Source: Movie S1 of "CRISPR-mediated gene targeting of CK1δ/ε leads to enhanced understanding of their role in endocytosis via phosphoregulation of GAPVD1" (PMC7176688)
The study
The authors use CRISPR/Cas9 to tag two related human protein kinases, CK1δ and CK1ε, at their own genes in HEK293 cells, so that each is made at its normal level. They study where the kinases are found, which proteins they bind, and their role in endocytosis.

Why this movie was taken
It is part of the basic description of where the tagged kinases are in living, unsynchronised cells, alongside images of fixed cells. The HEK293 cells carry mNeonGreen (a green fluorescent protein, shown here in grey) on all copies of CK1δ or of CK1ε; brighter means more tagged kinase. No other marker is shown. There are two fields side by side, probably one kinase each; the panels carry no labels, so which is which is not certain. Spinning disc confocal, 60x objective, 37 °C, no drug treatment mentioned. The methods give one image every 30 s for 5 min, but the file has more distinct frames than that, so the timing is unsure. No clock or scale bar is visible.

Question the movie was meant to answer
Where is the tagged kinase in living cells, and does its distribution change over time or stay the same?

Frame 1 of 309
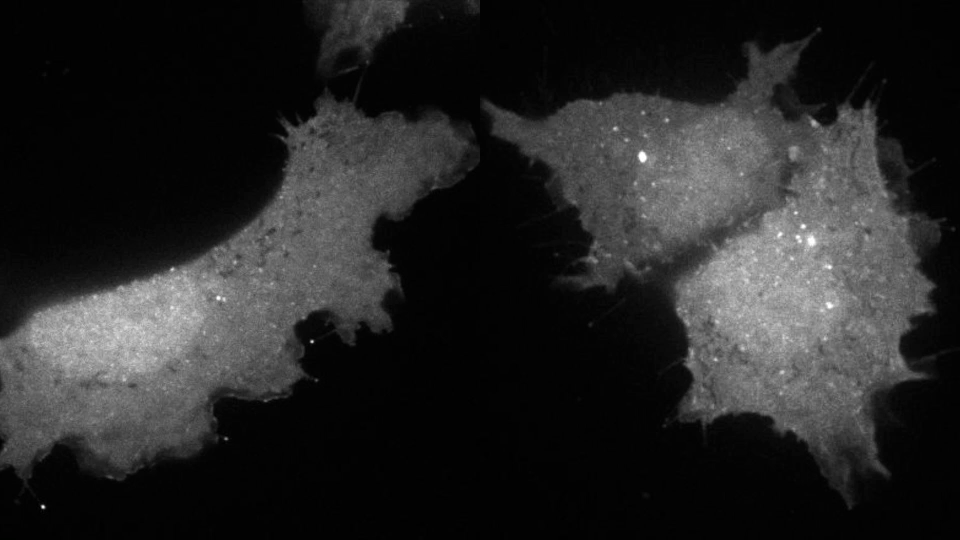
CK1δ and CK1ε are closely related serine/threonine kinases with high intrinsic activity, so where they sit and what they bind largely decides which substrates they phosphorylate. From other work, they act on circadian clock proteins, Wnt signalling through Dishevelled, and the centrosome; their yeast relative Hrr25 helps start clathrin-mediated endocytosis. Here mNeonGreen reports one of them at its natural level, and the movie asks whether its pools hold still or exchange and move.

At the start, most of the kinase is spread through the cytoplasm as a fine-grained haze, reaching into the spread margins and thin protrusions. In the left-hand cell it is richer in a smooth oval that is probably the nucleus, while small dark gaps in the cytoplasm are probably organelles that exclude it. The two right-hand cells show a weaker central rise, which greater cell thickness could also produce.

A smaller pool is concentrated in puncta: tiny dots across the cells, some at protrusion tips and margins, and a few much brighter bodies beside the probable nuclei on the right. The small dots could be endocytic sites or vesicles; the bright bodies could be centrosomes, endosomes or protein clusters. Without a second marker their identity stays open, and one frame cannot show whether they move.

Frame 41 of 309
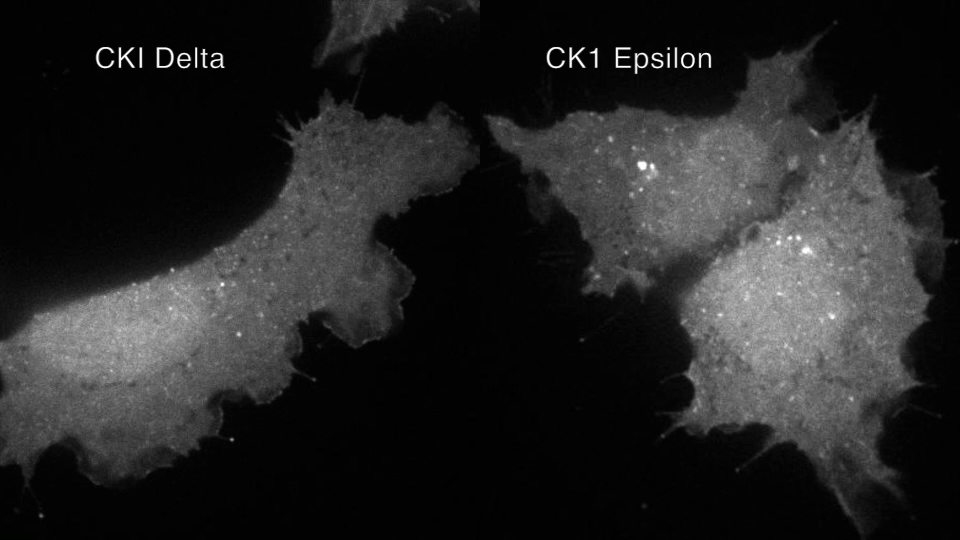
The on-screen labels settle which kinase is which: CK1δ is in the left field and CK1ε in the right. Each image is held for ten frames, so this interval holds only four time steps and quick bodies cannot be followed between them. Both kinases keep their broad cytoplasmic pool and central enrichment, while the bright bodies beside the nuclei rearrange. In the upper CK1ε cell, one dominant body dims, several smaller dots surround it, and by now they form a tighter cluster beside a faint haze. The CK1ε group in the lower cell also blurs and returns. Further along that nucleus's margin, a punctum with a fainter close companion holds its place in every image. In the CK1δ cell, a bright body appears beside the nucleus, shrinks among a few dots, swells again, and is now gone, leaving small puncta.

The repeated return to one juxtanuclear region suggests a centrosome with vesicles or satellites moving around it on microtubules, but this is a guess. Bodies drifting through the thin optical section could produce the same flicker, so it does not show kinase being recruited or released.

The cells are also actively remodelling: the CK1δ cell spreads a rounded lobe from its lower margin, and diffuse kinase fills it, as expected of a mobile cytosolic pool.

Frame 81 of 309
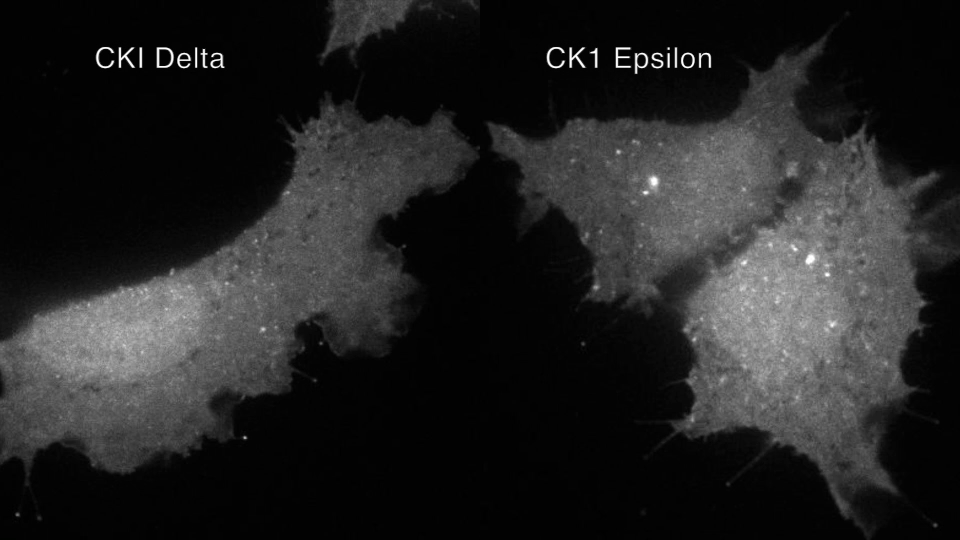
The bright CK1ε bodies keep regrouping around the same juxtanuclear site in each cell, while the cytoplasmic and central pools stay steady. In the lower CK1ε cell, a row of dots beside an already bright body thins as that body becomes compact and dominant, with small dots shifting around it. That could be an organising centre such as the centrosome, or clustered endosomes. The fainter punctum with its close companion, further along the nuclear margin, is a rival candidate: both parts stay together through the interval, as a centrosome's two centrioles would.

In the upper CK1ε cell, the cluster fades to a hazy patch, returns as about three bodies, becomes separate dots beside another hazy patch, and ends as one bright body with a small companion. The haze could be bodies out of focus, or a broader juxtanuclear pool that shows when the bright bodies move aside.

CK1δ keeps one small dot in the same place beside its nucleus throughout, while others near it come and go. Its spread lobe becomes ragged at the edge, probably through actin-driven ruffling, and tip puncta persist on several thin protrusions in both fields.

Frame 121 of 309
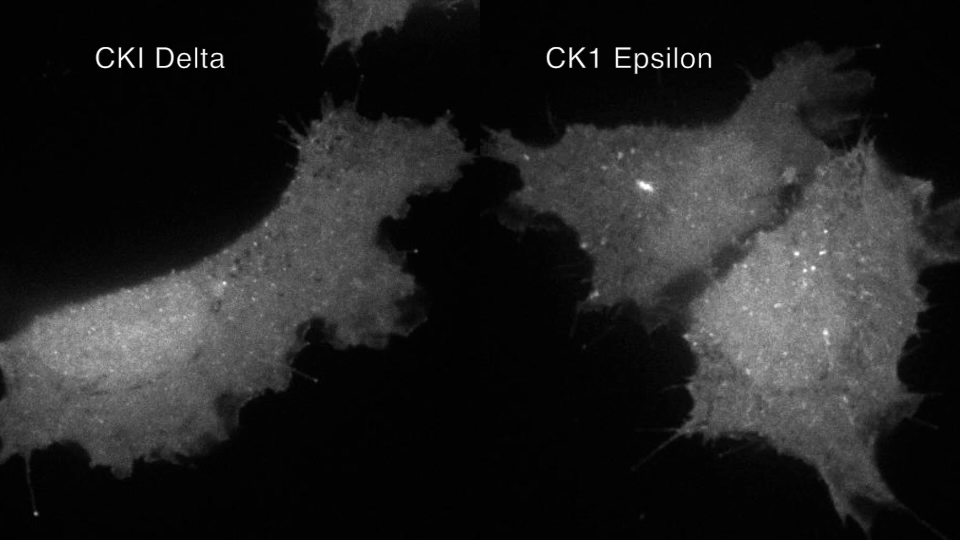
The brightest CK1ε structures change shape without leaving their juxtanuclear sites, while the diffuse and central pools hold steady. In the upper CK1ε cell, the compact body and its small companion give way to a bright spot in a hazy halo, then to a short, sharp rod. The rod could be a centriole pair seen side-on, two bodies too close to resolve, or an elongated endosome. Reorientation within the thin section would explain it without any new kinase arriving.

In the lower cell, the dominant body shrinks, recovers, then disappears, leaving several small dots, as a vesicle cluster would more readily than an organising centre. The punctum with its companion stays put, while the companion swings part-way round it, so this pair is the better centrosome candidate.

CK1δ now shows a broader hazy patch beside its nucleus, about 15% above the surrounding cytoplasm. In mammalian cells CK1δ is known at the Golgi, centrosome, microtubules and vesicles [PMC5268481], and this patch could be the Golgi or pericentrosomal region. Separate bright dots appear farther out in the cytoplasm.

The upper CK1ε cell broadens its narrow protrusion into a ragged lobe, probably by actin-driven spreading, and diffuse kinase fills it. A small curl, probably a membrane ruffle, appears and vanishes where the two cells face each other.

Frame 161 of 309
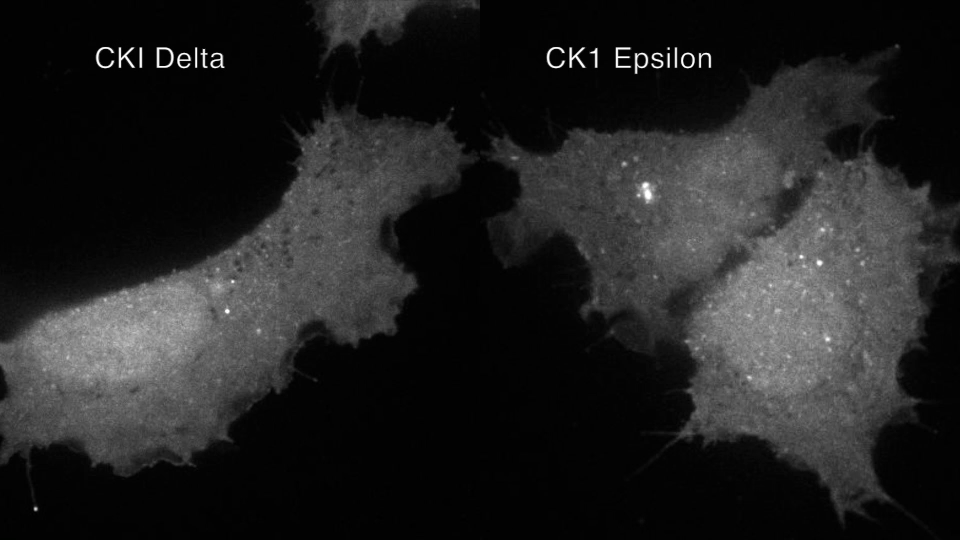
The bright juxtanuclear CK1ε structure in the upper cell proves to be a cluster of separate bodies rather than a single rod. It opens into a short arc of several bodies, closes to a touching pair, blurs to one spot with a hazy arc, then sharpens into stacked bodies pointing in a new direction. Having more than two parts weakens my reading of the rod as a simple centriole pair. Vesicles or satellites packed around a centrosome remain possible, as do clustered endosomes.

In the lower CK1ε cell, a small compact dot brightens near the old site of the dominant body, though whether it is the same body cannot be told. The steady punctum and its companion are unchanged.

CK1δ's hazy patch stays in one place beside the nucleus through the interval and peaks at about 20% above its surroundings, so this is a lasting local pool, probably the Golgi or pericentrosomal region. Much brighter compact dots appear and move around it, probably vesicles.

Diffuse and central pools persist in all three cells. The upper CK1ε cell pushes thin sheets from its left and lower margins, probably by actin-driven spreading; their dim CK1ε signal probably reflects thinness rather than exclusion.

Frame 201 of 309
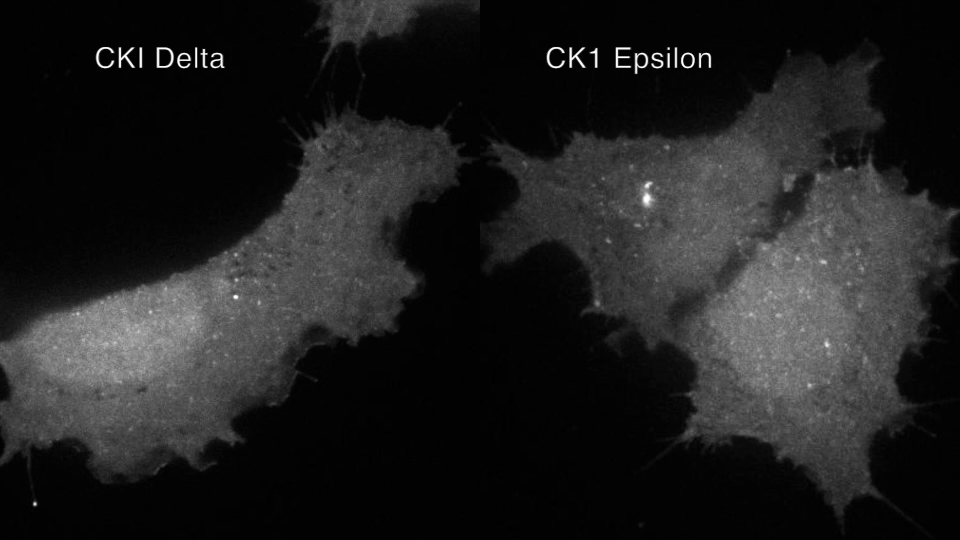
Both kinases keep their broad cytoplasmic and central pools while the brighter puncta behave as a mixture of lasting and short-lived structures. In the upper CK1ε cell, the juxtanuclear cluster stays in place but turns: stacked bodies become a large body with a tilted companion, blur, then sharpen into an elongated body with a small curved neighbour. That again fits several vesicles or satellites held at one site, though not necessarily a centrosome.

In the lower CK1ε cell, the punctum and companion beside the probable nucleus hold their place again, so the pair is probably anchored, whereas the brighter dots nearby shift and fade. CK1δ's bright dots go from one main dot to about four, then two, then one, while its hazy juxtanuclear patch fades towards the level of the cytoplasm. Vesicle transport or passage through the optical section could explain the dots; a small change of depth could hide the patch.

The upper CK1ε cell's left sheet fills in and its lower sheet withdraws. Its upper lobe narrows, opening a gap spanned by fine threads, probably retraction fibres, beside its neighbour.

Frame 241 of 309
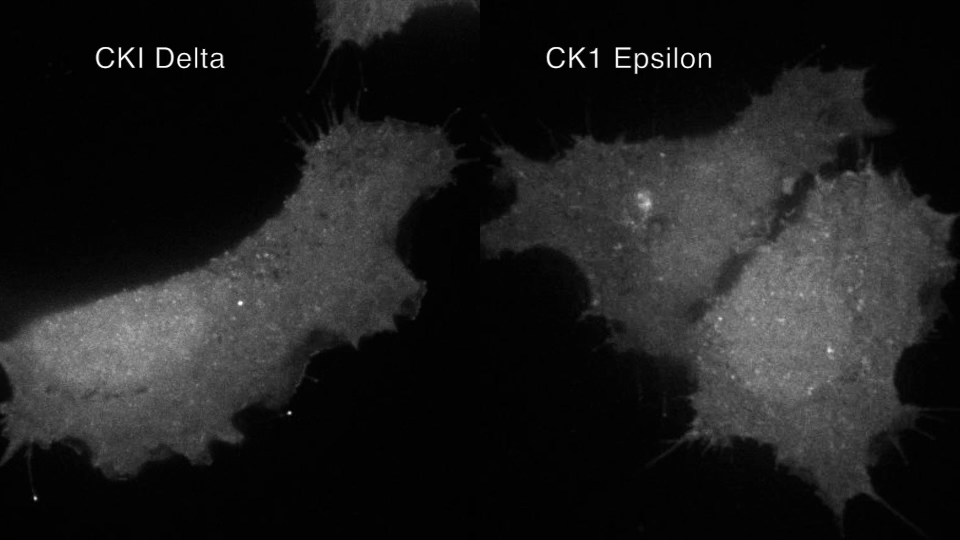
The juxtanuclear CK1ε cluster in the upper cell stays at one site but loosens. It separates into several bodies, becomes one compact body above a granular patch, briefly sharpens into stacked bodies, and is now a dimmer, rounded group of small bodies. This supports several vesicles or satellites held together rather than one solid structure. In the last step its summed signal falls by roughly a quarter, so spreading apart within the section is not enough; some bodies probably left the optical section or the site, or lost kinase.

In the lower CK1ε cell, the anchored punctum and its companion again hold their place, while a brighter dot nearby appears and fades. CK1δ goes from one main dot to two and back to one. A bright CK1δ spot also appears just beyond the lower margin, probably at a protrusion tip or on shed material.

Diffuse kinase persists in all three cells, and its richness in the centre relative to the cytoplasm barely changes. The upper CK1ε cell's lobe draws back at its outer edge, and the gap between neighbours narrows.

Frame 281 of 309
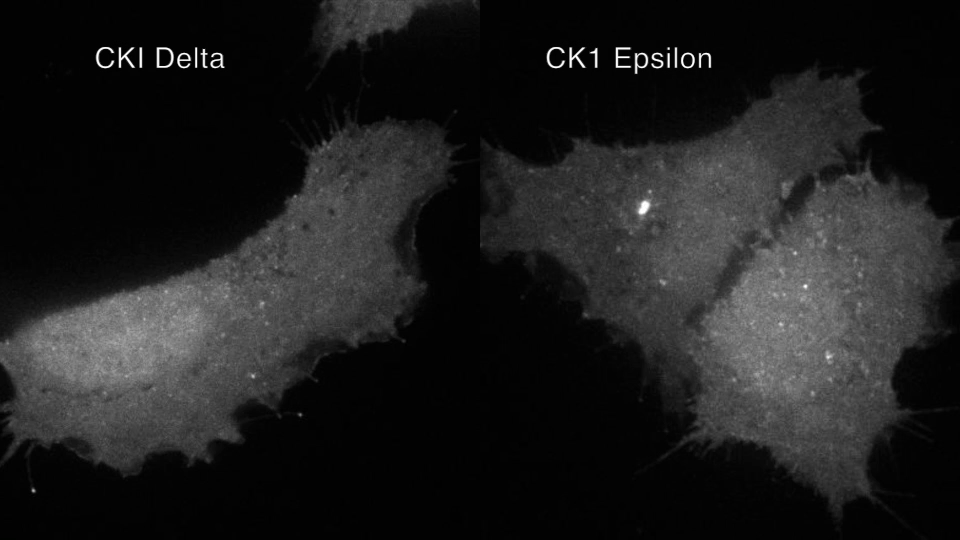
The juxtanuclear CK1ε cluster in the upper cell reassembles at its old site. The loose group shrinks to a small spot over a faint patch, then becomes a very bright curved body and finally a tilted, elongated body. The dim, open phase was therefore not lasting dispersal. The site's summed signal rises by more than half as the bright body forms, so tighter packing alone cannot explain it: vesicles or satellites must have come back into the optical section, or more kinase bound there.

In the lower CK1ε cell, the anchored punctum and its companion hold their place at unchanged strength, while sharp dots appear over the central region. These may be vesicles above or below the nucleus rather than nuclear bodies. CK1δ goes from one main dot to two, then to small, dim ones, while its diffuse distribution is unchanged.

The spot beyond CK1δ's lower margin now sits at the end of a visible thin protrusion, favouring a tip over shed material. A thin sheet spans the notch in that cell's margin, and small projections partly bridge the gap between the CK1ε neighbours, probably through actin-driven extension.

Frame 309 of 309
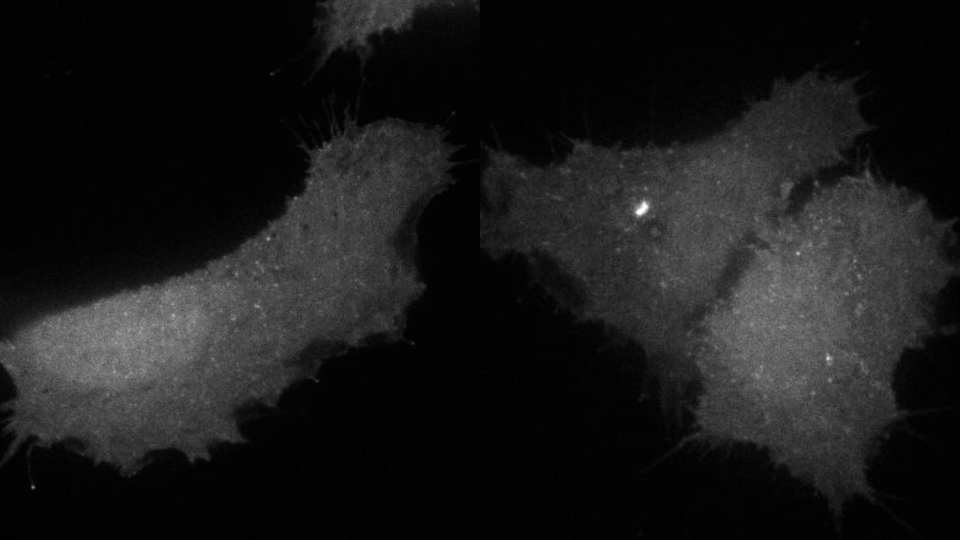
The juxtanuclear CK1ε cluster in the upper cell ends the movie at its usual site, still rearranging: the elongated body rounds up beside faint neighbours, then lengthens again, leaning slightly further over. A small dark ring with kinase signal at its centre stays beside it, probably a vacuole or other organelle excluding the cytosolic pool. In the lower CK1ε cell, the anchored punctum holds its place while most of the sharp dots over the central region fade, so those were short-lived or left the section. CK1δ's small juxtanuclear dots also fade, as does the tip spot on its newer thin protrusion, while the tip on its long-standing lower protrusion remains. Projections still bridge the gap between the CK1ε neighbours.

Both fields dim by about a tenth or more and lose fine detail, most clearly in the last CK1ε image, so a small focus shift probably adds to bleaching; it does not show kinase loss. Overall, each kinase keeps a steady cytoplasmic and central distribution with puncta changing on top. CK1ε has a lasting juxtanuclear cluster in one cell and an anchored pair in the other; CK1δ had a hazy juxtanuclear patch for much of the movie. Whether these are centrosome, Golgi or endosomes needs a second marker; whether kinase molecules exchange there needs photobleaching recovery.

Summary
CK1δ and CK1ε, each made at its natural level, occupy a large diffuse pool and a small punctate pool. The diffuse kinase fills the cytoplasm throughout, including newly spread lobes, as expected of a mobile cytosolic protein. It is richer in a central oval, probably the nucleus: about 1.8 times the cytoplasm in the CK1δ cell, and about 1.7 and 1.5 times in the upper and lower CK1ε cells.

The puncta change against this steady background. In the upper CK1ε cell, one bright body (frame 1) gives way to a juxtanuclear cluster of several parts, which loosens and weakens at 241–260 and is bright and compact again by 271–309. The lower CK1ε cell loses its large dominant body by frame 121, shows a smaller bright dot nearby at 151–200, and keeps an anchored punctum with a close companion from frame 1 to 309. CK1δ has bright dots that come and go, and a hazy juxtanuclear patch in one place, clearest at 111–180 and about 15–20% above its surroundings. Vesicle transport, clustering and passage through the optical section could all contribute.

The cells meanwhile extend and withdraw lobes and thin protrusions, probably through actin. The file holds 31 distinct images, each shown for ten frames. That would fit 5 min at one image every 10 s, or 15 min at the stated 30 s, so frame numbers are used and no speeds are given.

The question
Partly answered. Both kinases are mainly diffuse in the cytoplasm, with a central, probably nuclear enrichment and scattered puncta, and both also show a juxtanuclear concentration: bright bodies for CK1ε, and a fainter patch with occasional bright bodies for CK1δ. Frames 1, 81, 161, 241 and 309 show that this overall distribution is stable: the centre-to-cytoplasm ratio in each cell changes little, with no wholesale shift between compartments. The puncta and cluster do rearrange: compare the CK1ε cells at 81, 161, 241 and 309, and CK1δ at 15, 115, 155 and 309. In other mammalian cells CK1δ is found at the Golgi, centrosome, microtubules and vesicles [PMC5268481], which fits but does not identify what is seen here.

The movie does not identify the puncta, separate real turnover from focus changes, or show whether molecules exchange within steady pools. Both fields dim by about a third over the movie, probably by bleaching, with a focus shift added in the last image. The brightest bodies are clipped in the display, so their true peaks are unknown, and no untagged cells are shown to exclude autofluorescence. With one CK1δ and two CK1ε cells, differences between the kinases remain tentative.

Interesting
1. The upper CK1ε cell's cluster repeatedly opens and re-forms at one site. Its summed signal in the section falls to frame 260 and then rises by more than half by 280, so the change is not just loosening and packing. It could be vesicles or satellites held near a centrosome or Golgi, or clustered endosomes, moving in and out of the section. I am confident it is multipart, but not of its identity. Test with pericentrin, PCM1, GM130, Rab5 and Rab11 markers in fast z-stacks, then add nocodazole to see whether it disperses.

2. The lower CK1ε cell's anchored punctum keeps one close companion, which swings part-way round it during the movie. Two linked parts at the nuclear margin suggest a centrosome with its two centrioles, better than the bright bodies that vanish. Persistence is clear; identity is a guess. Test with centrin or γ-tubulin, and ask whether CK1δ's hazy patch lies around the same structure.

3. Bright puncta sit at the tips of thin protrusions, including a lower one on the CK1δ cell seen from frame 1 to 309 and a newer one that appears at about 231 and is gone by 301. Kinase might bind a tip complex, or a swollen tip might simply hold more cytosol. The location is clear; enrichment is uncertain. Test by ratio to a membrane dye and a free cytosolic fluorophore, with myosin-X as a tip marker.

